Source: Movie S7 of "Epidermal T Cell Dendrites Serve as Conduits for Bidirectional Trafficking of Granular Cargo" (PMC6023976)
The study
The authors label intracellular granules of dendritic epidermal T cells (DETCs), gamma-delta T cells with long projections (dendrites) resident in mouse epidermis, and film them in the ear skin of living, anaesthetised mice, using time-lapse confocal microscopy and photobleaching.

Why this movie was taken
It belongs to the experiments using fluorescent antibody against the DETC T cell receptor (anti-Vγ5-AF647), injected into the ear of a healthy IL2p8-GFP mouse 6 days before filming; the antibody fluorescence is used to follow granules. In these mice, DETCs are the only GFP-positive epidermal cells. Top: overlay, apparently GFP in blue and AF647 in yellow (colours inferred). Bottom: AF647 alone, 'fire' intensity palette. Right: zoomed insets of dendrite ends. A white rectangle and white arrow mark a photobleached part of one cell's mid-body, not connected to a dendrite; red arrows mark dendrite areas the authors point out. Printed clock 00:00 to 30:37 min:sec; scale bar 10 µm.

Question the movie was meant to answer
How does granule fluorescence behave over time in the dendrites, and in the bleached mid-body area?

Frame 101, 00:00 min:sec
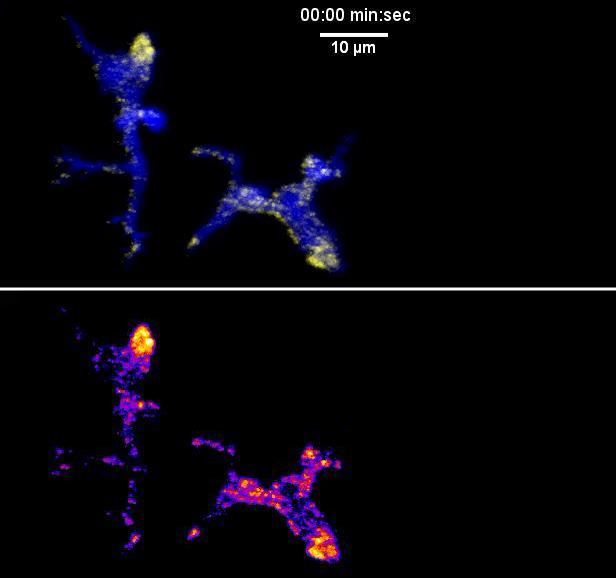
Two dendritic epidermal T cells sit in the ear epidermis, each with GFP filling its cytoplasm and outlining a body with branching dendrites. These resident γδ T cells survey neighbouring keratinocytes largely in place. In other work, their TCRs were found clustered at dendrite ends anchored near keratinocyte junctions, even in healthy skin. Anti-Vγ5 binds that receptor. Six days after injection, much of the antibody has probably been internalised with the TCR and now marks endosomal or lysosome-like granules, although antibody still on surface TCR clusters could look similar here.

The label is already unevenly distributed. Each cell holds its densest AF647 pool at one blunt end, while finer puncta are scattered through the body. Sparse puncta line the thin dendrites, with brighter ones at some tips, so antibody-bearing material reaches the far ends of the cell. Some GFP-filled regions carry little AF647, so the label follows discrete structures rather than cytoplasmic volume.

Bleaching part of a mid-body will test whether labelled granules move in from elsewhere. With no new antibody being supplied, any recovery should come mainly from redistribution of existing label, while changes in the dendrites would report local transport, gain or loss. No bleached zone is marked yet, so this frame serves as the starting distribution.

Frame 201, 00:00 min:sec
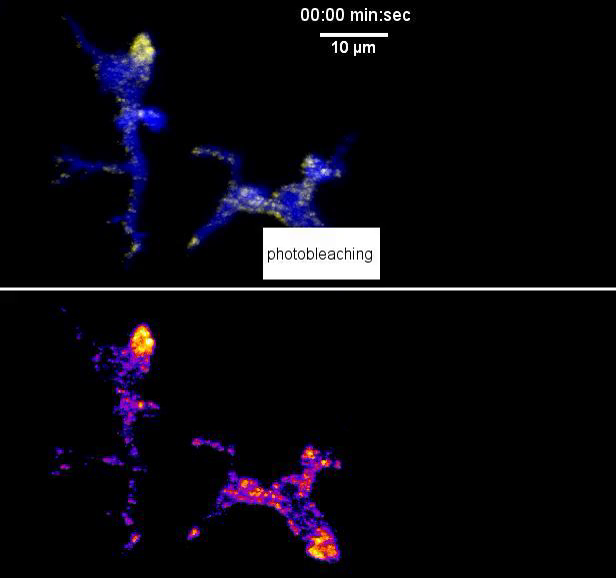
Neither dendritic epidermal T cell has visibly changed. The AF647-marked granules keep the same pattern in bodies and dendrites, and the dense pool in the blunt end of the second cell is still bright in the AF647 view, so this is still the pre-bleach state.

The photobleaching notice lies over that blunt end, which suggests that this dense pool, on a part of the body without a dendrite, is the target. Bleaching should destroy the fluorophore but leave the antibody, receptor and granules largely in place, so darkness there would mean lost label rather than lost granules. If bright granules then reappear, they probably came from unbleached parts of the same cell. If the zone stays dark, the granules there are probably held in place or exchanged slowly. The neighbouring cell, if left unbleached, can show how much signal fades from repeated imaging alone.

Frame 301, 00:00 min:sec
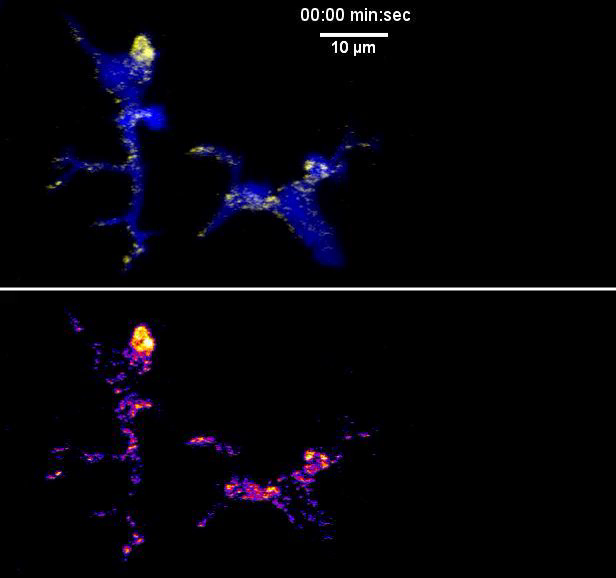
The bleach has removed nearly all AF647 signal from the second cell's blunt, dendrite-free end, while GFP still fills that end to its tip. Label density there falls by about 90%, against about 30% in the rest of that body, while the neighbouring cell's dense pool is almost unchanged, so the loss is mainly local. The cell part is intact, and its granules have probably lost fluorescence rather than left. Freely diffusing GFP could refill the zone within seconds even if some was bleached, whereas granule-bound label cannot. A few faint puncta survive toward the still-bright body, almost none at the tip.

The bleached cell's dendrites have also changed during the untimed bleaching gap. GFP in the lower dendrite facing the neighbour now ends about 2.5 µm closer to the body, its tip label dimmer, while the thin process on the opposite side reaches about 3.5 µm farther and carries puncta beyond its old end. Puncta along the upper dendrite look brighter. The cell may have withdrawn one process and extended another, taking granules along, though a changed focal depth or scan could contribute. This frame is the baseline for recovery.

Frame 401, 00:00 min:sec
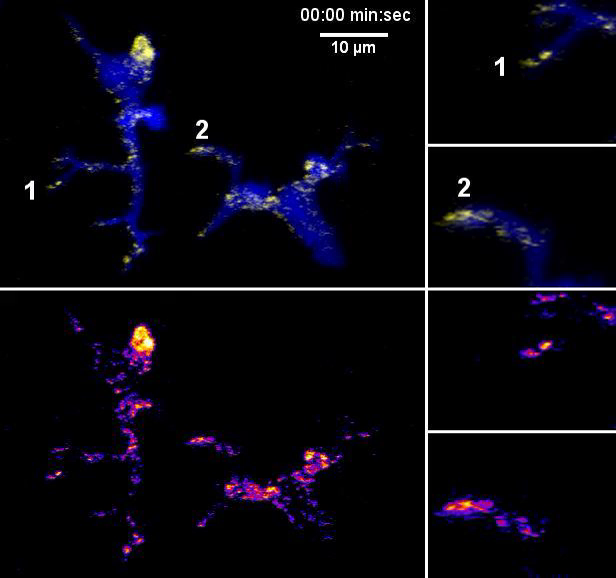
Neither dendritic epidermal T cell has changed: the clock still reads zero, and the AF647 pattern is the same, including the dark bleached end. The enlarged views now show how each cell stocks its dendrite ends.

The unbleached cell keeps two adjacent puncta at the end of one branch (1), with almost no label along the GFP-filled stretch leading back to the fork. The bleached cell holds an elongated cluster about 4 µm long at the end of its upper dendrite (2), trailed by smaller puncta, while the dendrite's base is nearly unlabelled. Such end-loading suggests that granules are retained at tips after being carried outward, or that TCR is internalised there and stays local; surface TCR clusters remain possible.

Whether these tip clusters hold steady, shift along the shaft or gain and lose signal should help separate anchoring from transport. Dendrite 2 also lets tip behaviour be compared with the bleached zone within one cell.

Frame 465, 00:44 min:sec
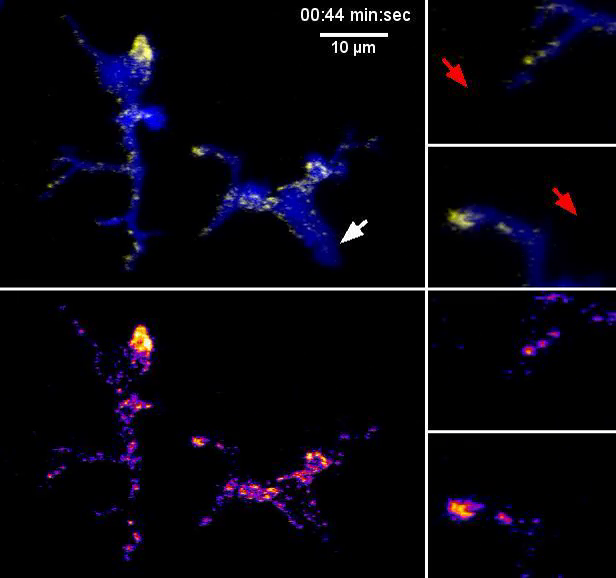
Within 44 seconds, the dendritic epidermal T cells have rearranged label in their dendrites, while the bleached end has stayed almost empty. At the end of dendrite 2, the elongated AF647 cluster has drawn into a shorter, brighter knot about 2 to 2.5 µm long, and the puncta behind it are fewer, with one standing out along the shaft. Short-range granule movement or gathering at the tip could do this, though a tilt or a small focus shift could also shorten the cluster.

In branch 1, the paired puncta have given way to a row of three reaching back toward the fork, and faintly labelled GFP-filled cytoplasm now shows beyond them. The tip may have extended by 1 to 2 µm or come into focus. The tip label is therefore not rigidly fixed.

The bleached end still holds only scattered faint puncta despite its GFP, so granules have not visibly refilled it from the bright body nearby; 44 seconds is too short to call the pool immobile.

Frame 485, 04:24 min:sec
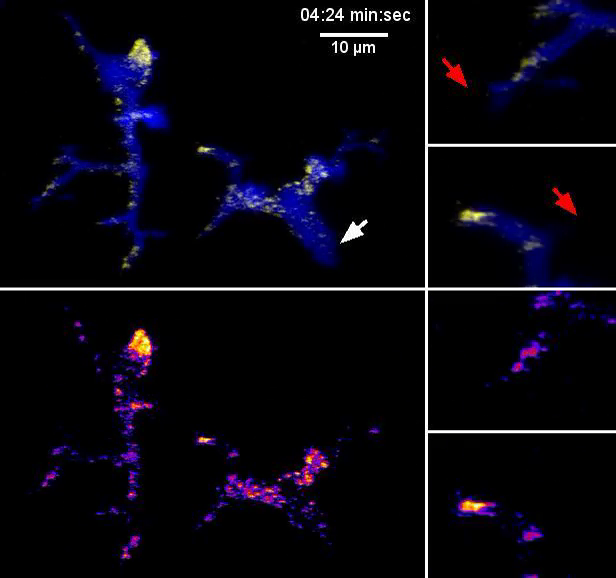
The granules at the dendrite ends keep merging and splitting while the bleached end stays dark for almost four minutes. In branch 1, the row of three puncta gathers into a brighter clump by about 2:34, lying about 1 µm nearer the fork than the brightest label did, then drifts outward again and loosens into two dimmer patches after 3:40. The label in this branch rises by nearly half meanwhile, so granules probably also arrive from elsewhere in the cell. The GFP-filled tip reaches about 2 µm farther, and a thin side twig appears. The extension leaves the clump some 5 µm behind, so most label here probably sits on granules inside the shaft rather than riding at the tip.

In dendrite 2, the shaft punctum probably joins the tip knot, which stretches backward at 1:28 and has tightened again by 2:34. The knot persists, consistent with retention there. A new patch gathers at the bend after label appears along the base, suggesting outward supply, though individual granules cannot be tracked.

The bleached end keeps its GFP but only scattered faint puncta, so motion elsewhere in the same cell has not refilled it.

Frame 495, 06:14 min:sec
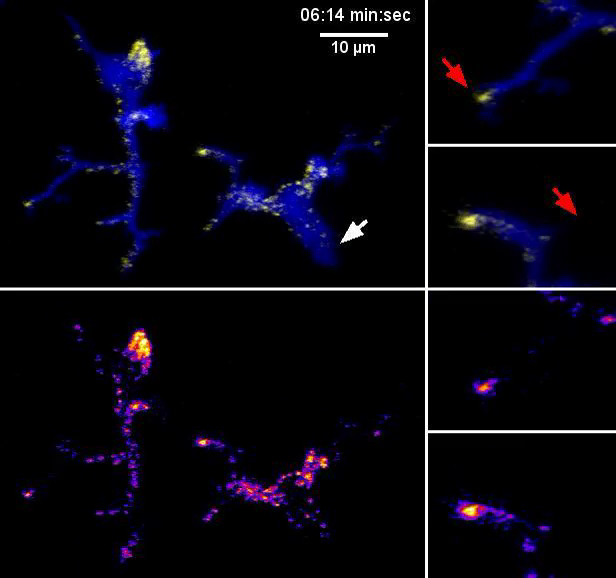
In dendrite 1, the dendritic epidermal T cell has run its AF647 label outward, nearly catching up with the extension that had left it behind. The mid-shaft clump gathers at 4:46, strings out by 5:08 and lies about 4.5 µm farther out by 5:30. By 6:14 one bright knot remains there and the shaft is nearly empty, although GFP still fills it, so focus loss alone is unlikely. Faint GFP continues about 1.5 µm beyond the knot, so the granules stop short of the true end. The brightest label travels at roughly 0.1 µm per second. This brief outward run suggests active granule transport, probably along microtubules, as lysosomes move in other cells (PMC9452499). Surface TCR clusters carried by membrane flow cannot be excluded.

Dendrite 2 behaves differently: its knot loosens around 5:08 and compacts again but never leaves the end, while label at the bend disperses and regroups. This fits longer retention with local reshuffling.

The bleached end remains GFP-filled with only scattered faint puncta, so transport within dendrites does not mean rapid exchange across the mid-body.

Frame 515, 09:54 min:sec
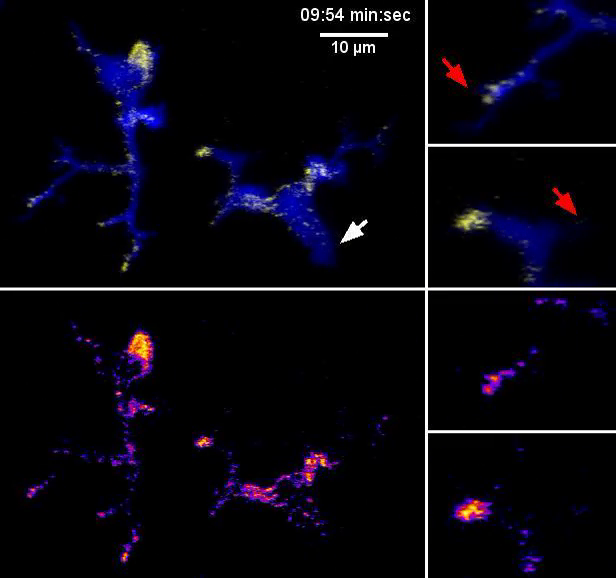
The dendritic epidermal T cell's dendrite 1 has again grown past its AF647 label. A thin, dim GFP-filled extension lengthens beyond the knot between 6:36 and 7:20, reaching nearly 2 µm farther, then fluctuates without further growth to 9:54. The label does not follow: it stays near its place, stretches backward from about 8:04, then breaks into dimmer puncta strung toward the fork. The label in this dendrite does not fall overall meanwhile, so the dimming is mostly spreading. Gathering near the tip is therefore reversible, probably because granules detach and move along the shaft in both directions, and extension does not require the label to lead.

In dendrite 2, the knot holds its place and broadens. A patch near the bend at 8:04 lies about 2 µm closer to the knot at 8:48 and may join it, though frame spacing prevents certain tracking. From the outer bend, a faint GFP-filled process grows to about 3 µm with almost no label in it, probably a starting branch. The lower dendrite facing the neighbour meanwhile shortens by about 2 µm, so this cell is remodelling several processes at once.

The bleached end still holds only sparse puncta, without clear recovery after nearly ten minutes.

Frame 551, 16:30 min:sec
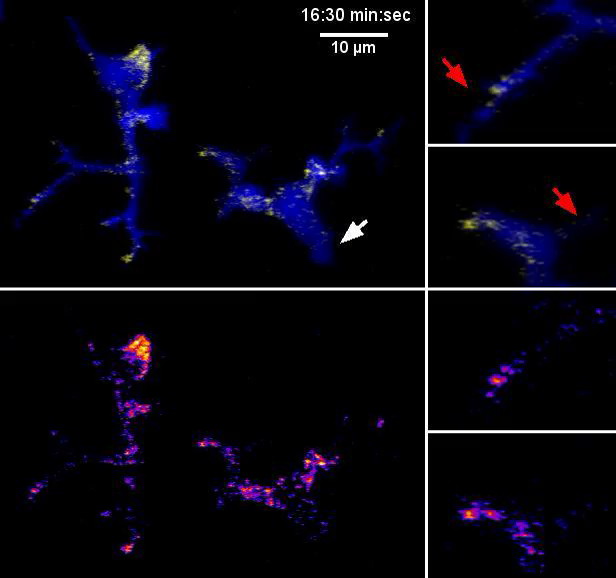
The dendritic epidermal T cell sends its first label into the new process at the bend of dendrite 2, then begins to draw label back from the original end. The GFP-filled process lengthens to about 4 to 5 µm by 15:24, and faint AF647 puncta enter it between 13:56 and 14:40, then fade almost entirely. GFP was there minutes earlier, so the branch forms before granules occupy it.

At the original end, the knot sheds patches at 11:00, regathers into a bright focus by 13:12, then loosens from 14:40. By 16:30 two dimmer foci remain near the tip, puncta run along the previously almost empty shaft to the bend, and the GFP-filled tip sits slightly nearer the body. The whole arm's label falls little faster than the unbleached body's, so this is mainly redistribution; granules probably travel inward, though supply from the base could contribute.

In dendrite 1, the scattered puncta regather by 13:12 and spread again by 16:30, mostly behind the extended end. GFP fills that extension more strongly and the side twig fades, so the cell has probably stabilised one process and withdrawn another.

The bleached end still shows no clear AF647 recovery, which fits local granule traffic within dendrites but little exchange into this mid-body region.

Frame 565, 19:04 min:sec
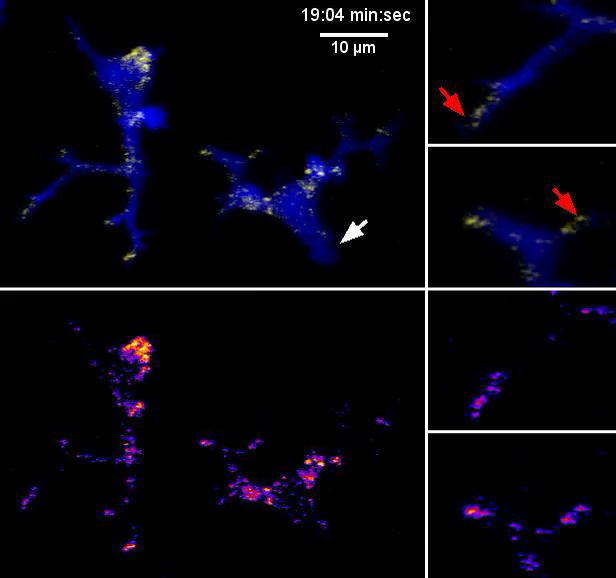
The dendritic epidermal T cell is now stocking its new side branch at the bend of dendrite 2, this time lastingly. AF647 patches appear at the branch base and beyond by 16:52, and by 17:36 a string of puncta runs from the bend to a focus about 3 to 4 µm out. The label dims at 18:20, then strengthens into two foci that nearly join by 19:04. The faint GFP-filled process was already about 4.5 µm long before this supply, so label again follows extension. The branch is probably very thin.

The main tip knot regathers by 18:42, but with less label than before: the original arm loses about a third of its AF647 over this interval, while the unbleached body holds steady. The side branch gains roughly two thirds as much as that arm loses. Granules have probably moved from one arm to the other around the bend, although individual ones cannot be followed and some may have come from or returned to the body.

In dendrite 1, a punctum splits off outward by 17:36, and most label then shifts about 2 µm into the extended end, forming a short row.

The bleached end remains GFP-filled without clear AF647 recovery.

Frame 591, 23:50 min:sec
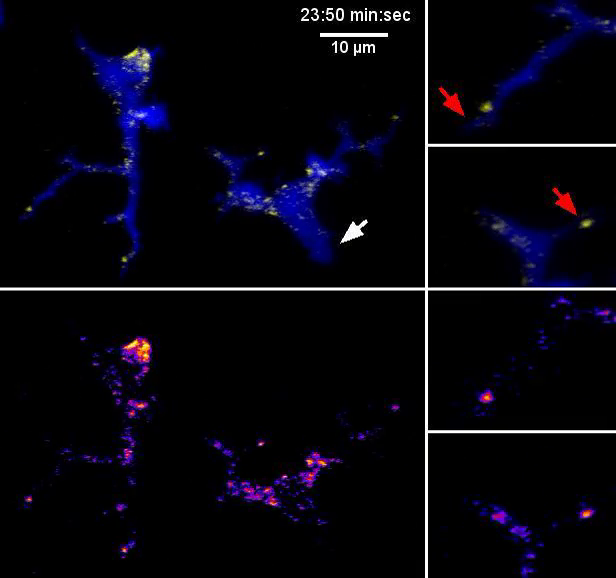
The dendritic epidermal T cells are now holding label at some branch ends while one process withdraws. In dendrite 2's side branch, the two foci become one by 19:48 and remain near the far end through 23:50, with little AF647 along the shaft. Meanwhile, the main tip cluster repeatedly loosens and tightens, then settles about 2 µm nearer the bend. The GFP-filled tip itself draws back by about 1 µm, so retraction accounts for part of the inward shift and granule movement within the shaft for the rest. The arm's total label falls little relative to the cell body, so the granules are mostly being moved inward rather than lost. Neighbouring branches of one dendrite can therefore store and release label independently.

In dendrite 1, the row thins, then gathers from 20:32 into a knot and ends as one small, bright focus, with faint GFP beyond. The tip itself has stopped advancing. Crowding or fusion of granules could concentrate the signal like this, as could surface TCR clustering; sharper focus may exaggerate the final compactness.

The bleached end still shows no clear recovery, so local accumulation continues without visible refilling there.

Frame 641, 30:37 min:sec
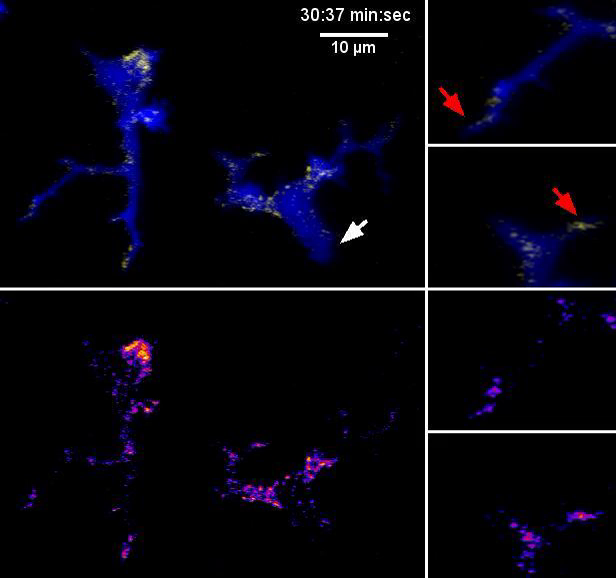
The dendritic epidermal T cell keeps withdrawing the original end of dendrite 2 while the side branch holds its own store. The main cluster condenses into two bright foci near the tip at 25:18, then shifts stepwise inward by up to about 3 µm, ending as scattered puncta around the bend at 30:37. The GFP-filled tip retracts by a further 1 µm, about 3 µm since 15:00, so granules are carried in with the shrinking process and also move inward faster than it. The side-branch label loosens and trails a string toward the bend at 28:36, yet ends as an elongated far cluster, suggesting retention with some exchange.

In dendrite 1, the single focus sends label into the extension at 25:18, then regathers and splits into two dimmer clumps over about 3 µm, so its compaction was reversible.

After 30 minutes the bleached end still contains GFP but only sparse puncta. Its label, the unbleached body and the neighbour's dense pool have all faded to about half, as imaging alone would cause, so the end has gained no measurable share. Granules are thus redistributed along dendrites over minutes, while this blunt region exchanges little, probably because its granules are held locally or because a dead end lies off the route of traffic.

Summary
Dendritic epidermal T cells stay in place while remodelling their dendrites, and antibody-labelled material, probably mostly internalised TCR granules, is redistributed within them. Bleaching emptied the second cell's blunt end of about 90% of its AF647 but left its GFP. In dendrite 1, label gathered mid-shaft, then ran about 4.5 µm outward between 4:46 and 6:14. GFP grew past it by about 7:20, label followed between 17:36 and 19:04, condensed by 23:50 and split by 30:37. The tip ended roughly 6 µm beyond its starting point. In dendrite 2, a tip knot loosened and regathered until about 16:30. A faint side branch grew from the bend by about 9:54, received a brief pulse of label at 13:56 to 14:40, and was lastingly stocked from about 17:00, while the original arm lost about a third of its label. The original tip then withdrew, by about 3 µm after 15:00, carrying remaining label inward. Active transport along microtubules is likely but not shown.

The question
In dendrites, fluorescence is dynamic: it gathers, splits, and moves outward or inward within minutes. Dendrite 1 shows this at 4:46 to 6:14 and 17:36 to 19:04; its total label rose by about a quarter over the first ten to twelve minutes despite imaging fade, so granules were delivered to it. Dendrite 2 shows label leaving one arm while its new branch gained about two thirds as much (16:30 to 19:26). The bleached mid-body end shows no recovery: its label density stayed near 15 to 17% of the unbleached body's throughout, while both faded by half. Label there therefore exchanges little over 30 minutes, although dark granules could still move locally unseen. No dendrite was bleached here, but companion movies with the same antibody show bleached dendrite ends regaining puncta within 8 minutes. Bleached mid-bodies in another companion movie also regained some label in 10 minutes, so the lack of recovery may belong to this blunt, dead-end region rather than to every mid-body. One bleached area and possible focus changes limit the conclusion.

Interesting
1. The second cell's two dendrites facing its neighbour shorten, the lower one almost into the body by 30:37, while the opposite arbor extends and branches, roughly doubling its GFP area. This could be polarised redeployment of surveillance. I am fairly sure of the shape change, less of its cause; deeper z-stacks with labelled actin and keratinocyte borders would test it.

2. GFP-filled extension precedes label in dendrite 1 (from about 7:00, label following at 17:36 to 19:04) and again in dendrite 2's side branch (GFP by 9:54, first label at 13:56), so growth may not need these granules at the tip, which might instead be supplied afterward. I am fairly sure of the order in these two processes. Faster imaging of many tips, with and without microtubule disruption, would test it.

3. Both cells start with their densest pool at a blunt, dendrite-free end, and the unbleached pool persists for 30 minutes while changing shape and dimming by about half, no more than the rest of the label. It could be a slowly exchanging lysosomal store or a stable surface TCR cluster. The pool is clear, its identity uncertain; lysosomal markers, surface-label quenching and photoactivation within the pool would distinguish these.

